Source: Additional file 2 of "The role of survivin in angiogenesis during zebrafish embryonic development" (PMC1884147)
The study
The authors reduce survivin, a member of the inhibitor of apoptosis family, in zebrafish embryos by injecting antisense morpholinos at the 1-4 cell stage. They then examine blood vessels using a transgenic endothelial reporter, dye injection into the circulation and live observation, and test for links with VEGF signalling.

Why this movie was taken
It shows blood circulation in a living survivin morphant, as the counterpart of a wild-type movie (Additional file 1). The text cites it for embryos co-injected with two survivin morpholinos, one against the 5'UTR and one against the start codon (3 ng each). It is a single transmitted-light view with no evident fluorescent marker; the paper names the axial vessels (dorsal aorta and posterior cardinal vein), inter-segmental vessels (ISV) and dorsal longitudinal anastomotic vessels (DLAV) as the vessels of interest in the trunk. The file has 326 frames of 320 by 240 pixels. The embryo's age, frame interval and scale are not stated for this movie, and the frames carry no labels.

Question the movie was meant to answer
In an embryo with reduced survivin, where in the trunk can blood flow be seen, and where can it not?

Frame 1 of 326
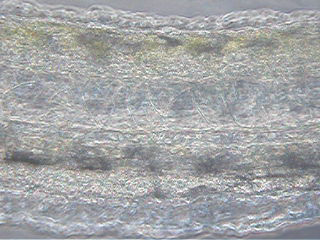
This is the trunk of a survivin-depleted zebrafish embryo in side view, its back uppermost. Yellow pigment cells and a few melanophores line the back above the neural tube. The notochord probably forms the paler central band, with fine curved lines that may be its vacuolated cell borders. Below it, melanophores mark the ventral trunk near the expected axial vessels; the coarse granular band beneath them could be yolk extension or a blood-filled venous bed, and flow should help decide.

In normal embryos, the heart drives blood tailward through the dorsal aorta and back through the posterior cardinal vein. ISVs sprout from the aorta between somites, climb to the back and join as the DLAV; once lumens open and connect, they carry blood too. Survivin opposes cell death and is needed for division, so its loss could leave endothelial cells too few to build these sprouts, while the earlier-formed axial vessels might persist.

The tissue layers are intact, and the yellow pigment suggests about two days of age or more, when ISVs would normally be perfused. No ISV or DLAV is distinguishable here, but unlabelled, empty vessels are nearly invisible. Moving blood cells will be the test; one still cannot show whether blood flows anywhere.

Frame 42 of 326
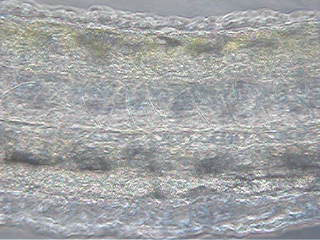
Blood is flowing through both axial vessels of this morphant, in opposite directions. Directly beneath the notochord, bright cell-sized shapes surge too fast to follow, then slow and settle. Surges begin after frames 6, 22 and 37, about 15 frames apart, as expected for heartbeats driving a dorsal aorta. As cells come back into focus after each surge they all slide the same way, which must be tailward if this is the aorta.

Deeper, among the ventral melanophores, a second stream runs the other way. Its cells move toward the head without stopping, where the posterior cardinal vein should lie. Such steady, opposed return flow identifies artery and vein and means that the axial circuit is open despite survivin loss. The melanophores and notochord border stay put, so a body twitch is excluded.

The coarse granular band below the melanophores carries no moving cells, which favours yolk extension over a blood-filled venous bed.

No stream crosses the somites or runs along the back, where ISVs and the DLAV would lie. This fits axial flow without intersegmental perfusion, but it cannot tell absent vessels from unlumenized or out-of-focus ones.

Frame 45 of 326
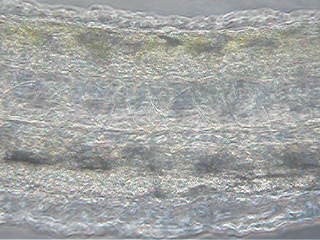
Blood cells in the dorsal aorta are slowing after a heartbeat. Bright, cell-sized ovals beneath the notochord slide tailward by about a cell length between frames 43 and 44, less between 44 and 45, while the notochord border and melanophores hold still. The ovals can therefore be matched from frame to frame, and their direction is readable: they decelerate as the pressure pulse dies away.

Farther ventrally, among the melanophores, cells in the cardinal vein stream headward at more than a cell length per frame. They are moving quickly while the aortic cells brake, so the venous surge probably lags the arterial one, as blood pushed through the tail takes time to return.

This flow means that the heart is pumping and that both axial vessels have open lumens despite survivin loss.

Nothing cell-sized passes across the somites or along the back. The fine lines over the notochord only fade and sharpen in place, probably from compression, and carry no cells. Four frames are too few to exclude an occasional cell in an ISV.

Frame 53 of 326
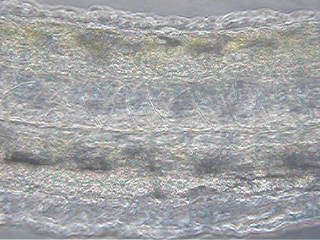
The dorsal aorta passes from near-rest into a new heartbeat. Beneath the notochord, bright blood cells barely shift between frames 46 and 51, keeping their arrangement as flow dies away at the end of diastole. Their pattern is then lost in a single frame, and by frames 52 and 53 the strip is smooth and streaked along the body axis, although the notochord border and nearby melanophores stay sharp and still. Fast cells smear this way during a pressure pulse. It begins 14 frames after the previous one.

The vein does not stop when the artery does: cells among the ventral melanophores keep moving headward, slowing toward the end of the cycle. A compliant vascular bed that empties between beats could sustain this.

Some bright streaks just dorsal to the melanophores reappear in the same place over several frames. They lie between the two opposed streams, so they are probably vessel wall or the tissue separating artery from vein.

Still no cell-sized movement crosses the somites or follows the back, so ISV and DLAV perfusion remains undetected.

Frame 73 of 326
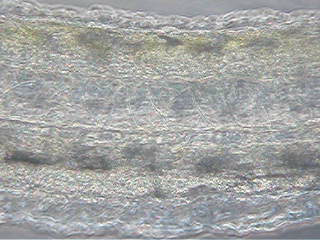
The dorsal aorta goes through one full cardiac cycle. Directly beneath the notochord, the streaked strip of frame 53 breaks up by frames 56 and 57, and discrete, rounded blood cells then slow almost to a halt, holding nearly the same arrangement from about frame 60 to 66. The next surge begins after frame 66, 15 frames after the last, so the streaks at frame 70 are fast-moving cells. By frame 73 the cells are slowing again and sliding tailward. The notochord lines have softened at 73, so image sharpness is not what brings the cells back.

The cycle is lopsided: flow starts within a frame and takes about six to eight frames to decay, which suits cardiac ejection and would be hard to explain by cell-poor plasma, since the same cells can be followed as they stop.

Among the ventral melanophores, cardinal vein cells continue headward throughout, including while the aorta is nearly still. The somites and back show no passing cells, so flow remains axial.

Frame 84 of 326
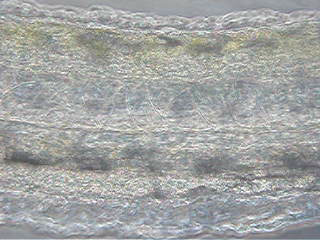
The aorta comes to near-rest and then receives another beat. Directly beneath the notochord, rounded blood cells stand out from frame 75 to 80 and hardly move, keeping the same order while flow is close to zero. The surge begins after frame 81, again 15 frames after the previous one, and by frames 82 and 84 the strip is smooth and streaked along the body axis. The fine notochord lines are crisp at frame 84, so general softening from compression is a poor explanation.

Three successive intervals of 14 or 15 frames now make a regular heartbeat the clear reading. The near-stop between beats suggests that little forward pressure remains late in each cycle, whether because the heart is slow, its stroke weak or downstream resistance altered.

Venous blood among the ventral melanophores still runs headward without a comparable stop. No cells climb between the somites or travel along the back, so flow remains confined to the axial vessels.

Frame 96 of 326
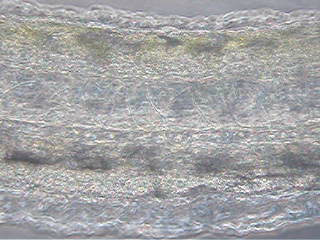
Blood cells in the dorsal aorta slow after the fast phase at frame 84 and come almost to rest. The streaked strip beneath the notochord breaks into rounded bright cells from about frame 86 to 88, which slide tailward less and less. From about frame 90 to 96 they keep nearly the same arrangement. In the last frames the cells nearest the head even drift slightly back toward it while those nearer the tail still creep tailward. That brief backflow may be elastic recoil of the vessel or leakage back toward the heart; the movie cannot say which.

Surges have begun after frames 51, 66 and 81, exactly 15 frames apart, which fits a heartbeat and not random plasma gaps.

A thin bright line just ventral to these cells holds its place. It lies between the aortic and venous streams and is probably the aortic floor or the tissue beneath it.

Venous cells around the melanophores continue headward. No cells cross the somites or follow the back, so ISV and DLAV flow remains undetected.

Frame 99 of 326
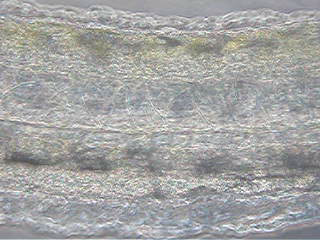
The heart has just sent another pressure pulse down the dorsal aorta. The rounded blood cells nearly at rest beneath the notochord at frame 96 give way to a smooth, lengthwise-streaked strip by frame 97, and it stays that way through frame 99. The notochord lines are crisp at frame 99, so softening from compression does not explain the loss of round cells. This fast phase begins 15 frames after the one that started after frame 81. The switch takes one frame, whereas cells regained their outlines over several frames after frame 84; quick acceleration and slower decay suit cardiac ejection.

The cardinal vein has not yet felt the beat. Cells around the ventral melanophores still move headward only slowly, at about half a cell length per frame, while aortic cells are already too fast to follow. The venous stream is thus slowest as arterial flow is surging, which points to a delay while pressure passes through the vessels farther back.

No cells cross the somites or follow the back.

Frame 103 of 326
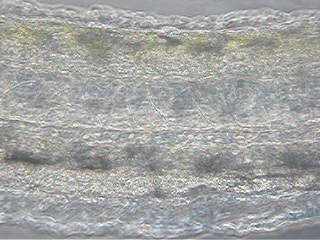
Blood in the dorsal aorta is slowing after the pulse that began at frame 97. Beneath the notochord, the streaked strip breaks up gradually: short bright shapes appear at frames 100 and 101, and rounded, cell-sized outlines are clearer by 102 and 103. Between those last two frames the cells can be matched, and they slide tailward by about a cell length or more. The fine notochord lines soften at frame 103 while the cells become more distinct, so a general gain in image sharpness does not explain their return.

The cardinal vein is now at its fastest. Cells among the ventral melanophores run headward at nearly two cell lengths per frame, three or four times their speed when the aortic pulse began. The pulse therefore reaches the venous side a few frames late and damped, as blood crosses from artery to vein.

The bright line ventral to the aortic cells is clearer again at frame 103, still between the two streams. No cells climb between the somites or run along the back, so flow is still axial only.

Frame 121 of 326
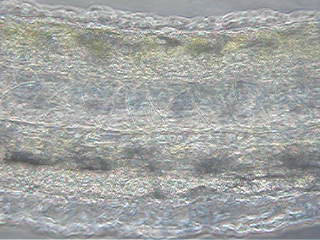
The heart drives one more pulse through the dorsal aorta after blood cells slow to a near standstill. Beneath the notochord, rounded cells become sharper through frames 106 and 109. A conspicuous bright pair seen at frame 109 is still there at frame 112, having moved tailward by only a fraction of a cell length, and its neighbours keep their places too. This is the pause at the end of diastole. The surge starts after frame 112, 16 frames after the last, and by frame 115 the pair has gone and the strip is smoother. Cells are rounded again and sliding tailward at frame 118, and by frame 121 they are slow once more.

The standstill is arterial only: venous cells near the ventral melanophores slow late in the cycle but never stop moving headward. Pressure stored in the vessels between beats could keep them going.

No cells cross the somites or follow the back, so ISV and DLAV flow remains undetected.

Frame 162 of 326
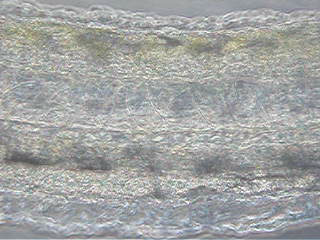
The heart beats three more times, and the axial circuit of this morphant remains perfused halfway through the movie. Surges in the dorsal aorta begin after frames 128, 143 and 157, 14 to 16 frames apart. Between them the rounded blood cells beneath the notochord brake while sliding tailward, then almost stop; those at frame 135 move little by frame 143, and cells at the head end scarcely move at all. Frame 162 falls near the end of a fast phase, before cells can be matched again. The notochord border and melanophores stay fixed.

The rhythm is steady, with no missed beat and no sign that flow is failing.

Among the ventral melanophores, cardinal vein cells stream headward throughout, faster a few frames after each aortic surge. The granular band below carries no moving cells, favouring yolk extension.

No cells cross the somites or follow the back in any frame of this interval, so perfusion of the ISVs and DLAV is still not detected.

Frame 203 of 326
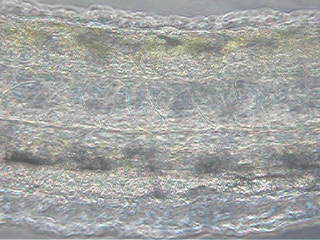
Blood in the dorsal aorta is still pushed in regular pulses, now starting after frames 172, 186 and 200, one every 14 frames. Beneath the notochord, slow, rounded cells at frames 169, 183 and 196 alternate with fast phases at 176, 189 and 203. The notochord lines are crisp at 203, so softening from compression does not explain the streaks there.

Around frame 196 one cell shows a clear oval rim and can be followed from about frame 194 to 199. It creeps tailward by roughly one cell width in that time, then vanishes when the next pulse arrives. It is probably an erythrocyte caught in late diastole, and it shows directly how little aortic blood advances between beats: most forward transport happens in the brief fast phase.

Venous cells among the melanophores continue headward. No cells appear across the somites or along the back, so flow remains axial.

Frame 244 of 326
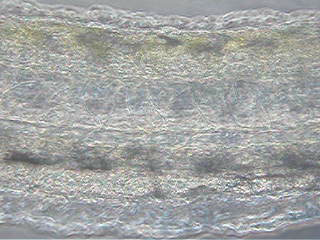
The dorsal aorta remains perfused in pulses, now through about three quarters of the movie. Surges begin after frames 213, 228 and 243, 13 to 15 frames after one another, so the rhythm varies by only a frame or so. Beneath the notochord, blood cells are slow and rounded at frames 210, 223 and 237 and in a fast phase at 217, 230 and 244.

At frame 244 part of the strip is unusually smooth. The new surge has just begun there, so fast cells are probably blurred, although a cell-poor stretch of plasma could add to it. The softer notochord lines mean that compression contributes to this frame, but the cell pattern really changes at this moment.

Around the ventral melanophores, cardinal vein blood keeps returning headward through all of these beats. No cells are seen crossing the somites or following the back, so flow remains axial, without showing whether ISVs and the DLAV are absent or merely unperfused.

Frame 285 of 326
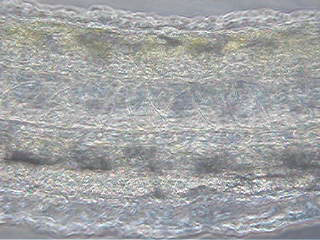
The aorta continues to beat without interruption, so axial perfusion lasts through most of the movie. A surge begins after frame 257 and another after 271, 14 frames apart. Beneath the notochord, cells are slowing at frame 251 and fast at 258. At 265 they are braking tailward, and at 271 they are rounded and nearly still, the last moment before the next surge. The same sequence follows: cells brake at 278 and move very little from 281 to 285.

The rounded cells at 271 therefore belong to the end of diastole and do not break the rhythm. Near the head end, cells again drift slightly headward late in the cycle, as if the vessel recoils or some blood leaks back toward the heart.

Venous cells around the ventral melanophores keep moving headward. The somites and back still show no passing cells, so flow stays axial.

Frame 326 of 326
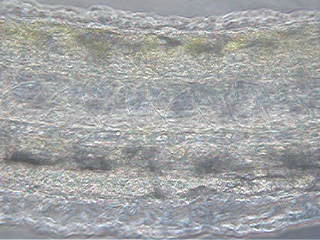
Both axial vessels of this morphant carry blood to the end of the movie. Aortic surges begin after frames 285, 299 and 314, still 14 to 15 frames apart. Beneath the notochord, cells are nearly still at frame 312, fast at 319, and at 326 round and slowing after a last tailward slide, while the notochord border and melanophores stay fixed.

Bright curved shapes just dorsal to a ventral melanophore at frame 305 lie within the venous stream, which runs headward throughout this interval. They are probably cells returning in the cardinal vein.

No passing cells are detectable across the somites or along the back, so visible flow remains axial. Survivin loss may have spared the early-assembled axial vessels while hindering later ISV sprouting or lumen opening. This movie cannot separate those causes, nor exclude vessels out of focus; the endothelial reporter and dye injection are needed for that.

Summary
In zebrafish generally, the heart drives blood tailward through the dorsal aorta and back through the posterior cardinal vein, and ISVs and the DLAV supply the somites and back. In this survivin morphant the axial loop works throughout. Directly beneath the notochord, aortic cells move tailward in 22 pulses that begin 13 to 16 frames apart (mean 14.7). Deeper, among the ventral melanophores, cells stream the opposite way, toward the head, as cardinal vein return.

Each aortic pulse starts within about a frame, stays too fast to follow for several frames, and decays until cells almost stop for the last few frames of the cycle. A single oval cell crept only about its own width from frame 194 to 199. Cells nearest the head often drift slightly backward just before the next beat. Venous flow never stops; it is slowest as the aortic surge begins and fastest about four frames later.

No blood cells were found crossing the somites or following the back. Survivin loss may have spared the early axial vessels while impairing later sprouting, endothelial survival or lumen opening, but the movie does not show the cause.

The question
The movie answers this for flow. Blood flows in both axial vessels: the dorsal aorta (best seen at frames 42–53, 96–121 and 194–203) and the posterior cardinal vein (all intervals, fastest at 99–103). It is not seen in any ISV or in the DLAV, in any of the 326 frames.

The wild-type movie is the control. Viewed the same way, it shows blood cells moving in several ISVs and in the DLAV as well as in the axial vessels, and adding the morphant movie's image noise to it does not hide the ISVs. Noise therefore cannot account for the missing flow here, although a vessel out of focus, a very rare cell, or an empty or plasma-only vessel could still be missed. Each movie shows one embryo.

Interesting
1. The morphant aorta almost stops between beats, and its pulse takes about 15 frames, against about 8 in the wild-type movie, where cells scarcely pause. If both were filmed at the same frame rate, which is not stated, this heart beats at about half the control rate. Other work found slower hearts in survivin morphants, about 60 against 86 beats per minute, with slowed or absent axial flow in at least half at the highest dose (PMC2670274). Confidence is high for the pulsing and low for the rate comparison. Timed imaging of heart and aorta in sibling morphants and controls would test it.

2. Aortic cells at the head end drift backward late in the cycle. This could be elastic recoil, or leakage through a poor valve; loss of one survivin gene is reported to impair atrioventricular valve formation (PMC2670274). Confidence is moderate for the drift and low for the cause. High-speed imaging of the valve alongside the aorta would decide.

3. Missing ISV flow need not mean missing ISVs. In another study, depleting survivin 1 (Birc5a) left ISVs delayed, thin or unconnected and the DLAV interrupted, while depleting survivin 2 (Birc5b) left both intact; axial vessels were also thinner (PMC2670274). Weak cardiac output could likewise leave vessels closed. Confidence in any one cause is low. Labelled endothelium with dye injection in the same embryo, and restoring survivin only in endothelium, would separate them.

